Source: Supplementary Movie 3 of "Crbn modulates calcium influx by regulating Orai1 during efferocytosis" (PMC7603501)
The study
The authors ask whether Cereblon (Crbn), the substrate-binding part of an E3 ubiquitin ligase, affects how phagocytes take up apoptotic cells, and at which step. They compare cells from normal mice with cells from mice lacking Crbn.

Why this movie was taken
It is part of the work on which step of uptake might depend on Crbn. Living mouse bone marrow-derived macrophages are filmed by confocal microscopy with beads that mimic apoptotic cells: 6 µm beads coated with phosphatidylserine (PS), a lipid that marks apoptotic cells. Top row: wild type (WT). Bottom row: Crbn-/-. Left column: CellTracker (green, dye filling the macrophages). Middle: CellTracker merged with Cy3 (red, label on the beads). Right: transmitted light (DIC). Coloured arrows mark individual beads being followed. According to the methods, imaging began immediately after beads were added, with one image every 20 s for 30 min; no clock or scale bar is visible in the frames supplied, but the bead diameter gives the scale.

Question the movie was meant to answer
How does the macrophage surface close around a bead, how long does this take, and does the time differ between the two genotypes?

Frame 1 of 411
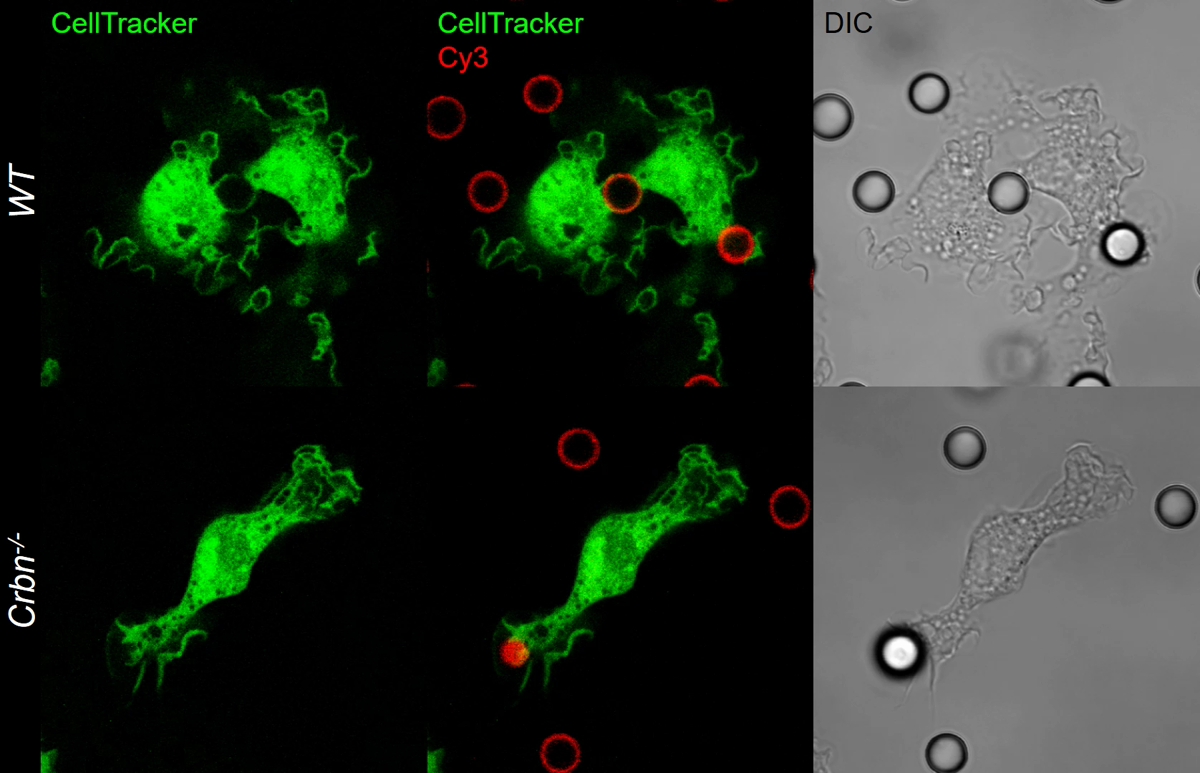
Bone marrow-derived macrophages recognise phosphatidylserine on dying cells through surface receptors and bridging proteins. From other work, uptake of apoptotic cells activates Rac1 around the target and drives actin assembly (PMC5380344), which pushes a thin cup of membrane and cytoplasm around it until the rim fuses and seals a phagosome. Here the PS-coated bead supplies the "eat-me" signal, so cup closure can be timed and compared with and without Crbn. CellTracker fills the cytoplasm, so a cup should appear as a dye-filled sleeve around the bead's Cy3-labelled surface.

Both genotypes are spread and putting out ruffles. The two WT macrophages extend curled, thin folds around their margins, while the Crbn-/- cell is elongated, with a ruffled lamella at one end and fine processes at the other. One WT bead, lying between the two cells, already has a thin CellTracker ring, so its uptake began before this frame and its start cannot be timed; a single optical section also cannot show whether it is sealed. A second WT bead touches the neighbouring cell's edge, with a small ruffle just beyond it. The Crbn-/- cell has a bead at its narrow end, cut near its cap as a filled Cy3 disc; a very faint dye-filled arc already curves around the bead's outer side, so wrapping has probably begun here too. Free beads lack any cytoplasmic ring.

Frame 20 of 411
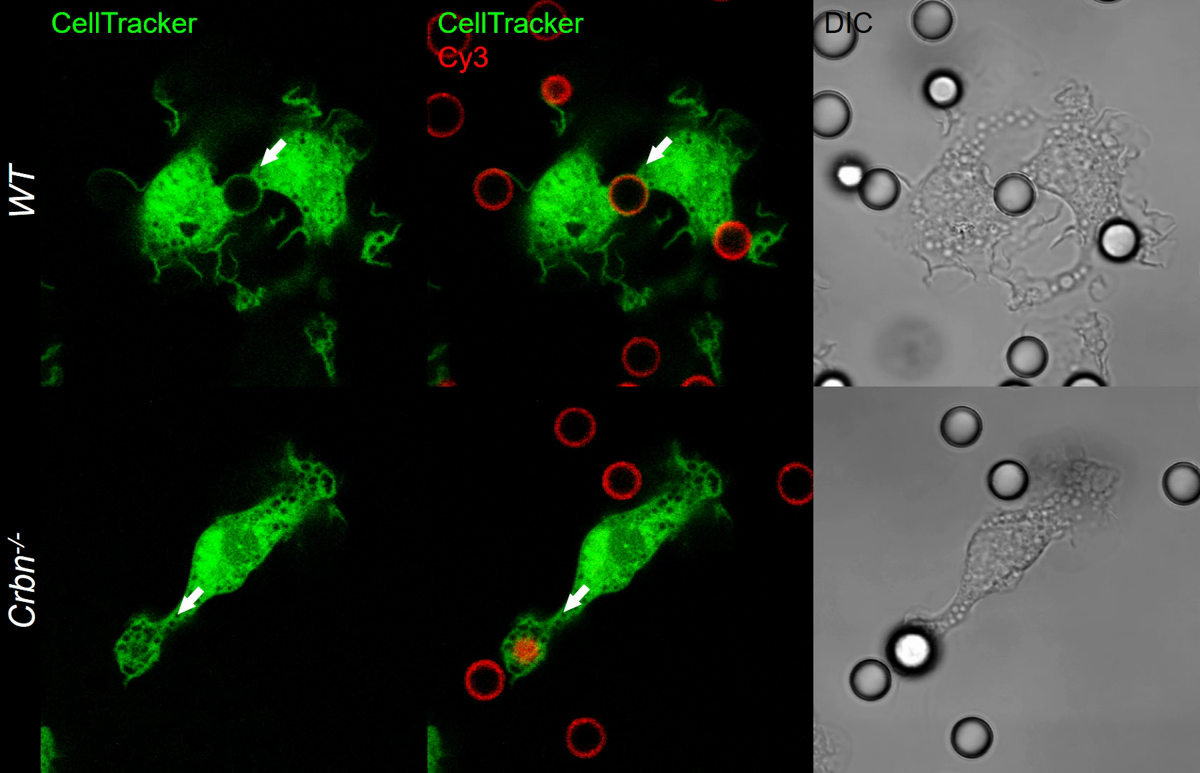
The WT macrophages are capturing on more than one front. The left cell extends a very thin, dye-filled arc from its outer margin around a bead that had no cytoplasmic sleeve before. The arc starts as a short spur about halfway through the interval and follows the bead's surface for roughly 40 s, which fits Rac-driven actin assembly guided along PS; the section does not show whether it is sealed. The arrowed bead between the cells keeps its CellTracker ring and shifts only about 1 µm, toward the right cell. The right cell briefly made a rounded loop containing no bead, so ring-shaped ruffles can form without a target. It also thickens its ruffles just beyond the bead at its edge, probably the start of a capture there.

The Crbn-/- cell draws its spread processes into a compact, mesh-like pod around its arrowed bead. The Cy3 disc stays about half as wide as the bead, so the bead still stands high and most of it lies above this plane, leaving closure unseen. New beads have settled beside this cell without any dye-filled ring.

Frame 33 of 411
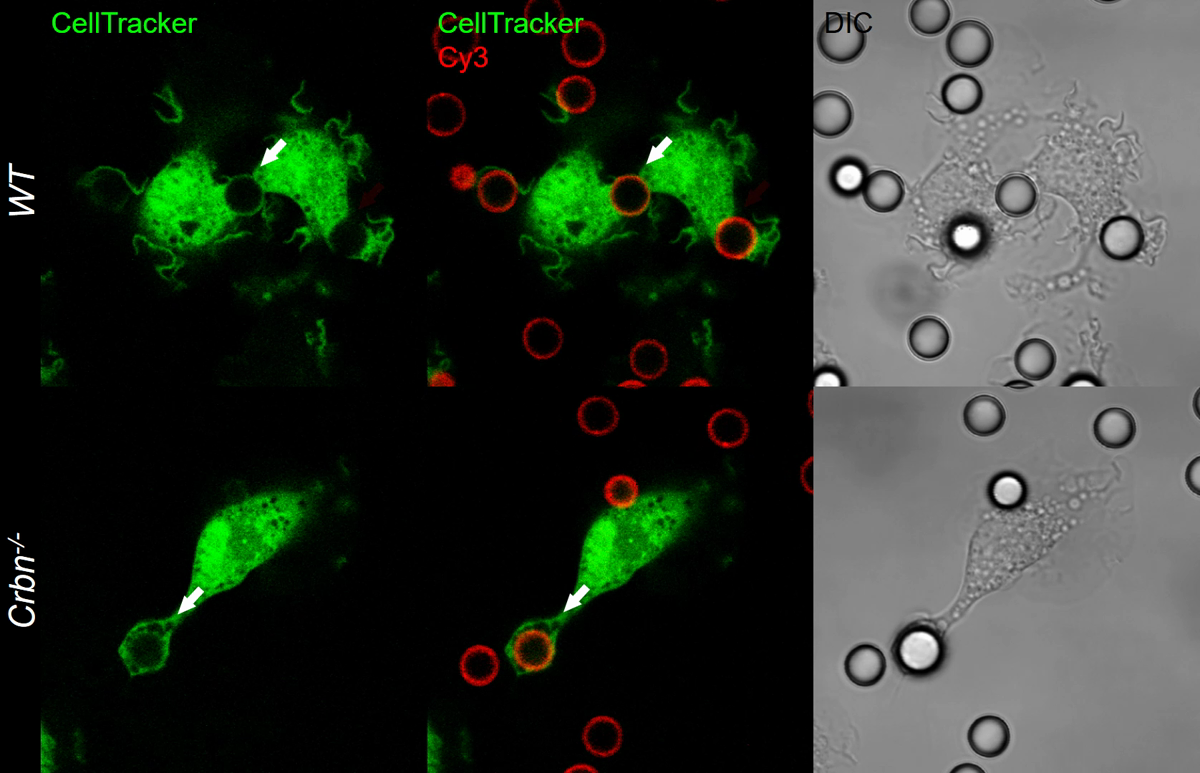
The Crbn-/- macrophage is now forming a recognisable cup. The mesh-like pod at its narrow end has opened into a CellTracker-filled sleeve around the arrowed bead, and the bead's Cy3 section widens from a cap to a ring. The bead is probably settling about 1 µm into the pod, although a small focus shift could contribute. So loss of Crbn does not block cup formation here, but the bead's top remains out of this section. A second bead rides up onto the cell body, without a clear sleeve.

The right WT cell is advancing its next capture: its body edge and a ruffle flank a bead that has dropped into the section, with a new arrow fading in there. Actin-driven folds probably meet around it from two sides. The left cell's outer fold persists without drawing its bead inward, so fold extension alone does not complete uptake. A second bead settles against that captured bead and then rises within about 20 s, its Cy3 ring becoming a cap, probably because the fold lifts it. The central ring is unchanged.

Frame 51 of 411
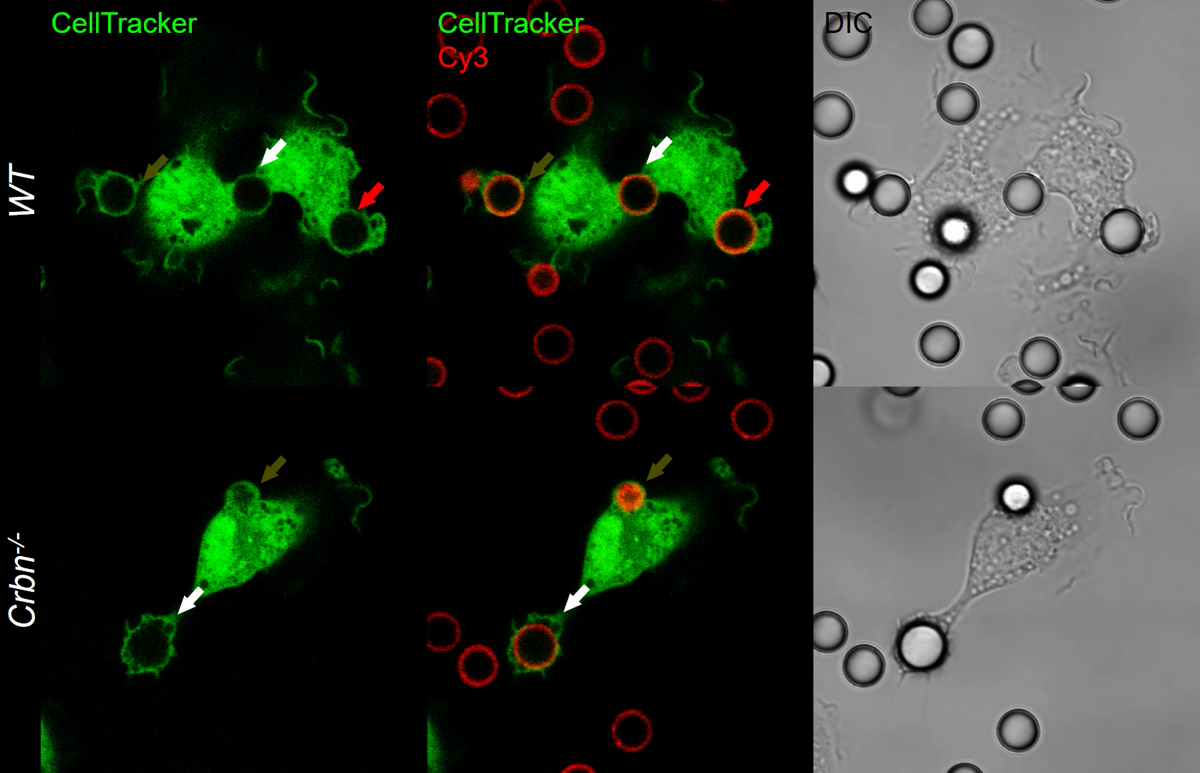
Both genotypes are now building cups in parallel, with local assembly, probably of actin, at each PS contact. In the right WT cell, the opposing folds have joined in this section into a continuous CellTracker sleeve around its outer bead, while ruffles persist on the far side. This took about a minute, if the movie's frames spread evenly over 30 min. The left cell's loose fold has tightened into a fuller ring with its bead still at the margin, so wrapping precedes inward transport here. That cell's lower ruffles also touch a newly arrived bead, whose section shrinks toward a cap, perhaps as they lift it.

The Crbn-/- cell has started a second cup: a thin loop rises from its body around the previously bare bead, then thickens. Dye beneath the bead's cap probably marks the cup base, leaving the rim above unseen. The first sleeve persists with a spiky outer edge. Crbn loss therefore spares cup initiation in this cell; sealing times remain unresolved.

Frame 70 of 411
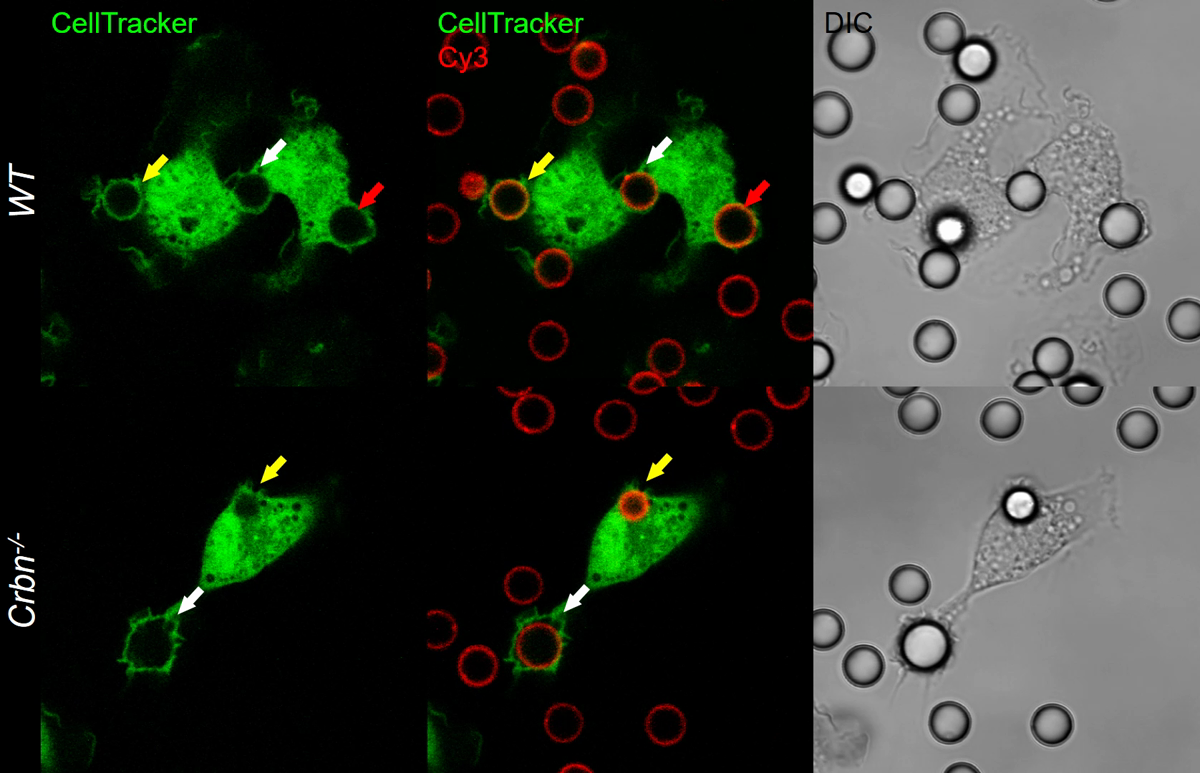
The Crbn-/- macrophage is carrying its second capture from surface cup toward engulfment. The loop that stood out from the body flattens as the bead sinks inward, leaving a CellTracker-poor hollow at the cell margin with short folds on its outer side. The Cy3 disc opens into a small ring, so the bead is probably descending into the cup as actin remodels and cytoplasm spreads around it; its upper part is still out of section, so closure remains unproven. The first bead stays in its increasingly spiky sleeve at the end of the thin neck. The folds at the cell's opposite end retract or leave the section.

In the right WT cell, bulky folds beyond the outer bead collapse into a close-fitting sleeve, consistent with maturation toward sealing. The left cell's wrapped bead barely moves inward. Its lower ruffles let down the bead they had raised: the Cy3 cap reopens into a full ring, the transmitted-light contrast returns to that of free beads, and the bead shifts toward the body. Lifting and lowering therefore probably belongs to this cell's probing of a target before any lasting wrap. No genotype difference in closure can be timed yet.

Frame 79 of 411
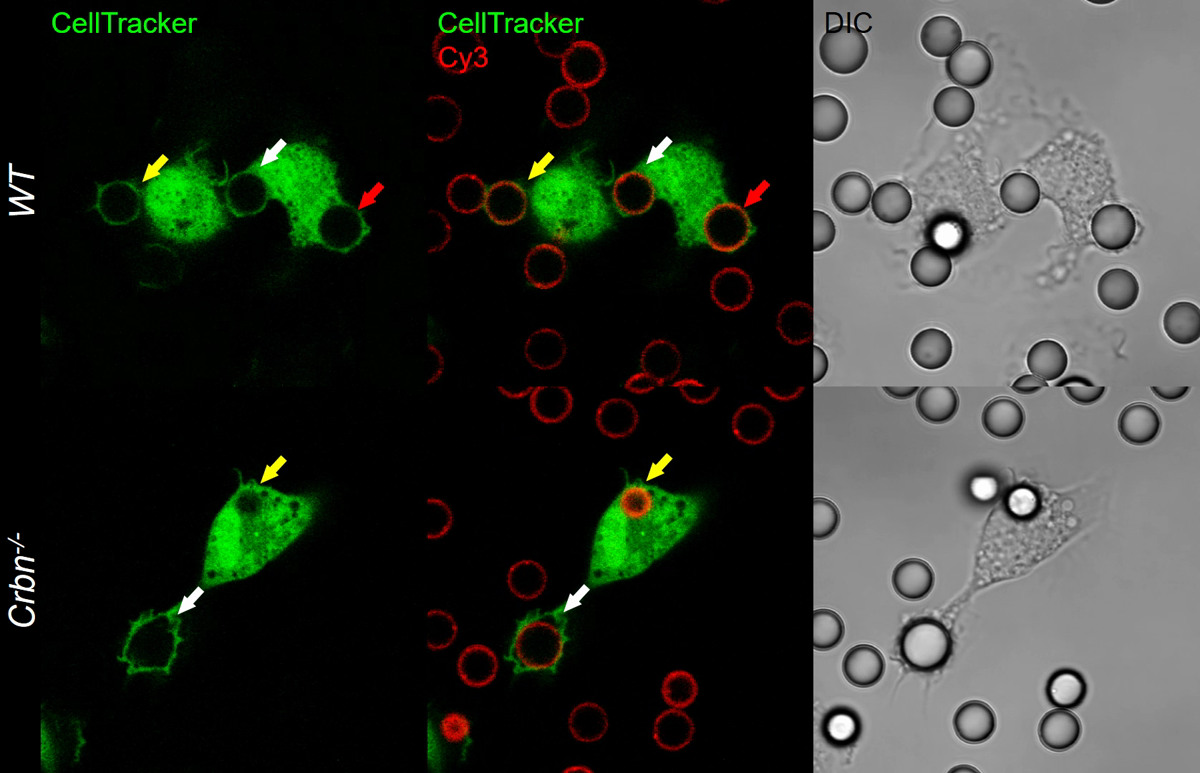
The WT macrophages are holding their captured beads in thin cytoplasmic sleeves that extend well up the bead surface. The WT section has probably moved upward, because the spread lamellae and ruffles vanish together while unattached beads also change their cross-section; this is not coordinated retraction. At this higher level, CellTracker still encircles the left, central and right arrowed beads, so the cups rise beyond the adherent margin, although their tops remain unseen. The left cell's lower bead has a very faint ring, suggesting that its ruffles climb into a sheet too thin to hold much dye. A Cy3 patch over that cell's edge is probably the underside of another bead resting on top.

The Crbn-/- macrophage changes little: its second bead stays in the marginal hollow with a small Cy3 ring, while a fine process lengthens from the surface outside it. Its first sleeve persists. Neither genotype shows further inward transport, so sealing still cannot be timed.

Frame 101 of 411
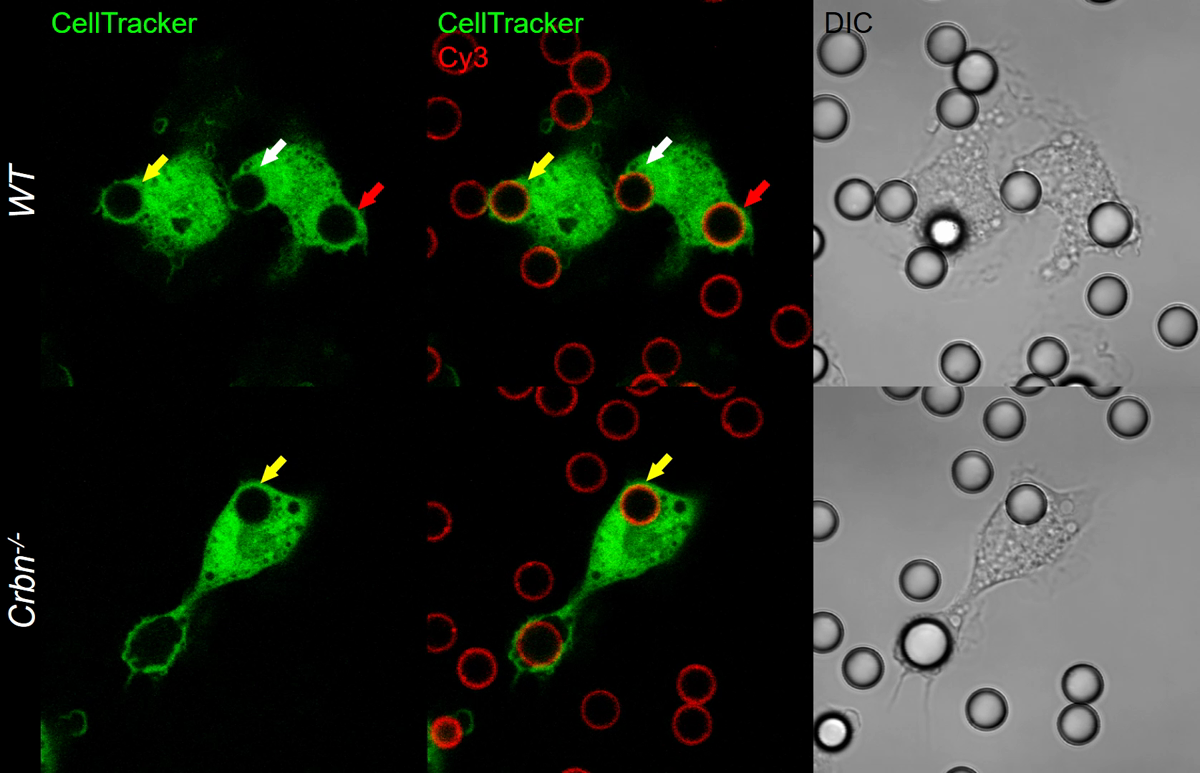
The Crbn-/- macrophage is drawing its second bead down into its body, the clearest inward movement so far. Over roughly a minute and a half, the Cy3 section widens steadily from about four fifths to full diameter while the dye-free cavity grows to match. A focus shift alone cannot explain this, because the bead's transmitted-light contrast comes to match that of the free beads while the cell's first bead barely changes. A continuous CellTracker rim now separates the bead from the medium, and the fine processes outside it shorten. Cortical actin has probably given way to a smoother covering, but a thin gap above could remain. The first sleeve also becomes less spiky, and dye-filled cytoplasm now bridges its neck. The authors' arrow on this first bead disappears about 6 min after it appeared, probably ending their tracking, although the bead is still out in its pod.

In WT, the lamellae return mainly because the section has moved back down. The three arrowed beads keep their sleeves with little inward transport. The bead that the left cell's fold had raised beside its captured one now lies level with the free beads. The left cell's lower bead loses its faint ring, so that cup has either withdrawn or left the plane.

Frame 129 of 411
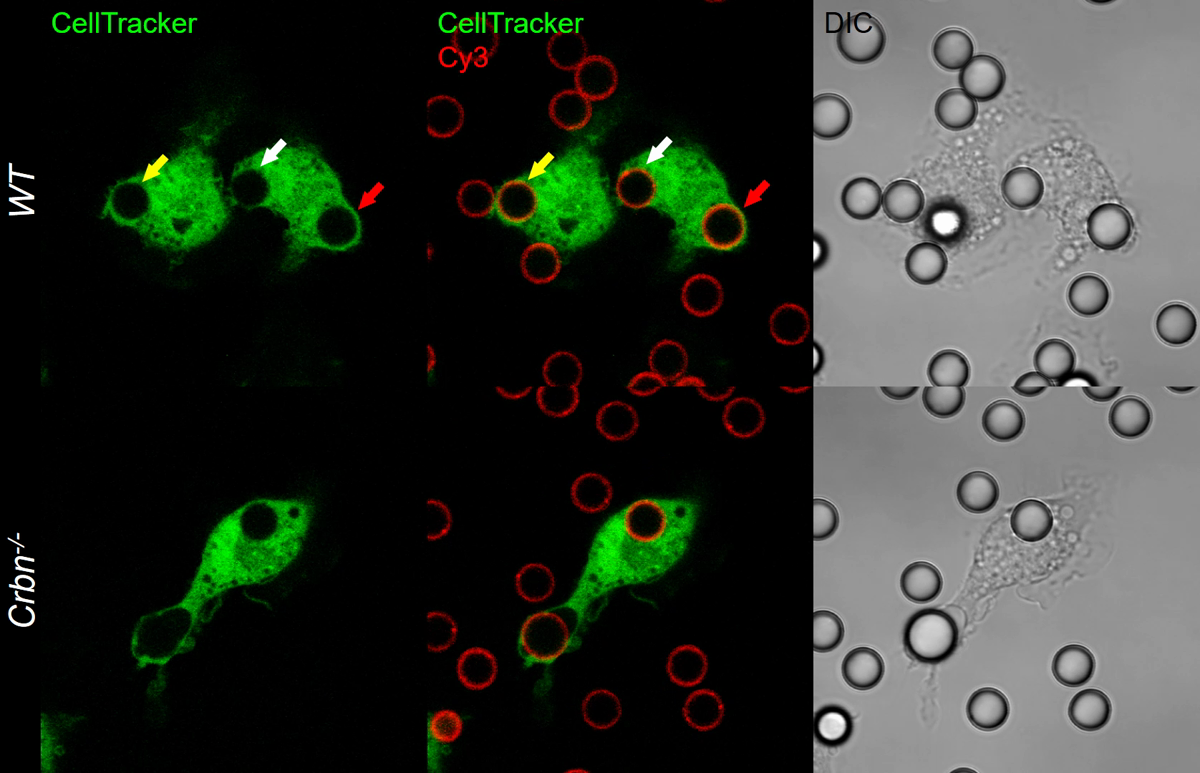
Both genotypes have moved from extending membrane to contracting and smoothing it around captured beads. The Crbn-/- macrophage carries its second bead nearly 3 µm further inward over roughly two minutes. Its outer margin retreats with the bead and keeps a continuous CellTracker rim, so part of this movement is cortical retraction, probably driven by actomyosin, rather than transport of a free phagosome. The arrow on this bead disappears about 5.5 min after it appeared, probably ending the authors' tracking, but sealing above this section is not shown directly. The same cell pulls its first bead's pod closer: the neck widens with cytoplasm and the spikes smooth away, while a thin ruffle spreads from the opposite flank. A dye-poor crescent lies between this bead and the neck-side wall of its sleeve, so the pocket is roomier than the bead.

In WT, the left bead finally shifts about 1 µm toward its cell. The bead touching its outer side follows, so the two probably adhere. The right cell's sleeve loses its spikes and becomes a smooth, even rim. The left cell's body draws away from the central bead, leaving it in the right cell's margin alone.

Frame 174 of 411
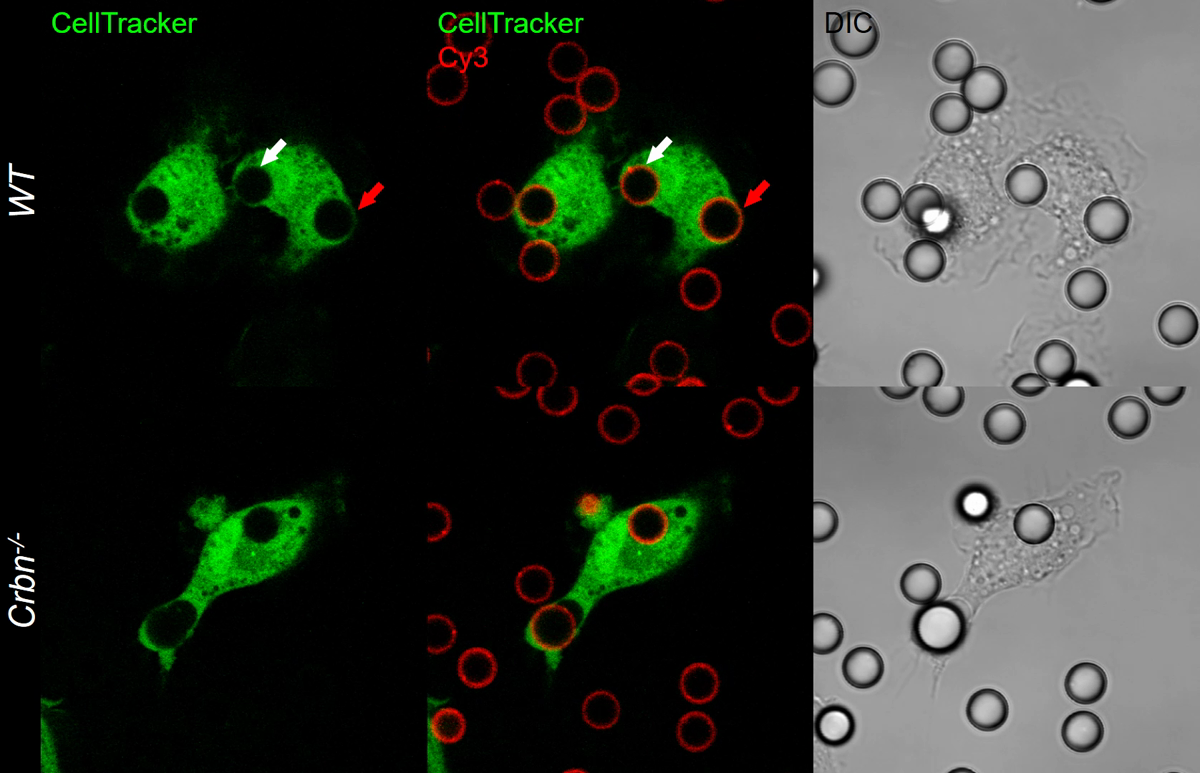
The left WT macrophage is completing the inward pull that the Crbn-/- cell made earlier. Its bead moves about 3 µm inward over about three minutes while the cell margin rounds up behind it, probably through actomyosin contraction. The attached outer bead follows by a similar distance. The arrow disappears about 8.5 min after it appeared and about 11 min after the first wrap, against roughly 5.5 and 6 min for the second Crbn-/- bead. Two beads cannot establish a genotype difference, and sealing remains unseen. In the right cell, the outer rim thins to a faint line, so cytoplasm has probably drained from the completed sleeve. Thin arcs from the left cell reach briefly around part of its lower bead and withdraw again.

The Crbn-/- cell starts a third capture: fine processes reach a bead beside its body, then thicken into a CellTracker tuft beneath it. The Cy3 ring shrinks to a cap and the transmitted-light contrast changes while neighbouring beads do not, so the tuft really lifts this bead. Its second bead stays internal, while the first pod briefly extends a mesh-like ruffle, then retracts it and moves toward the body.

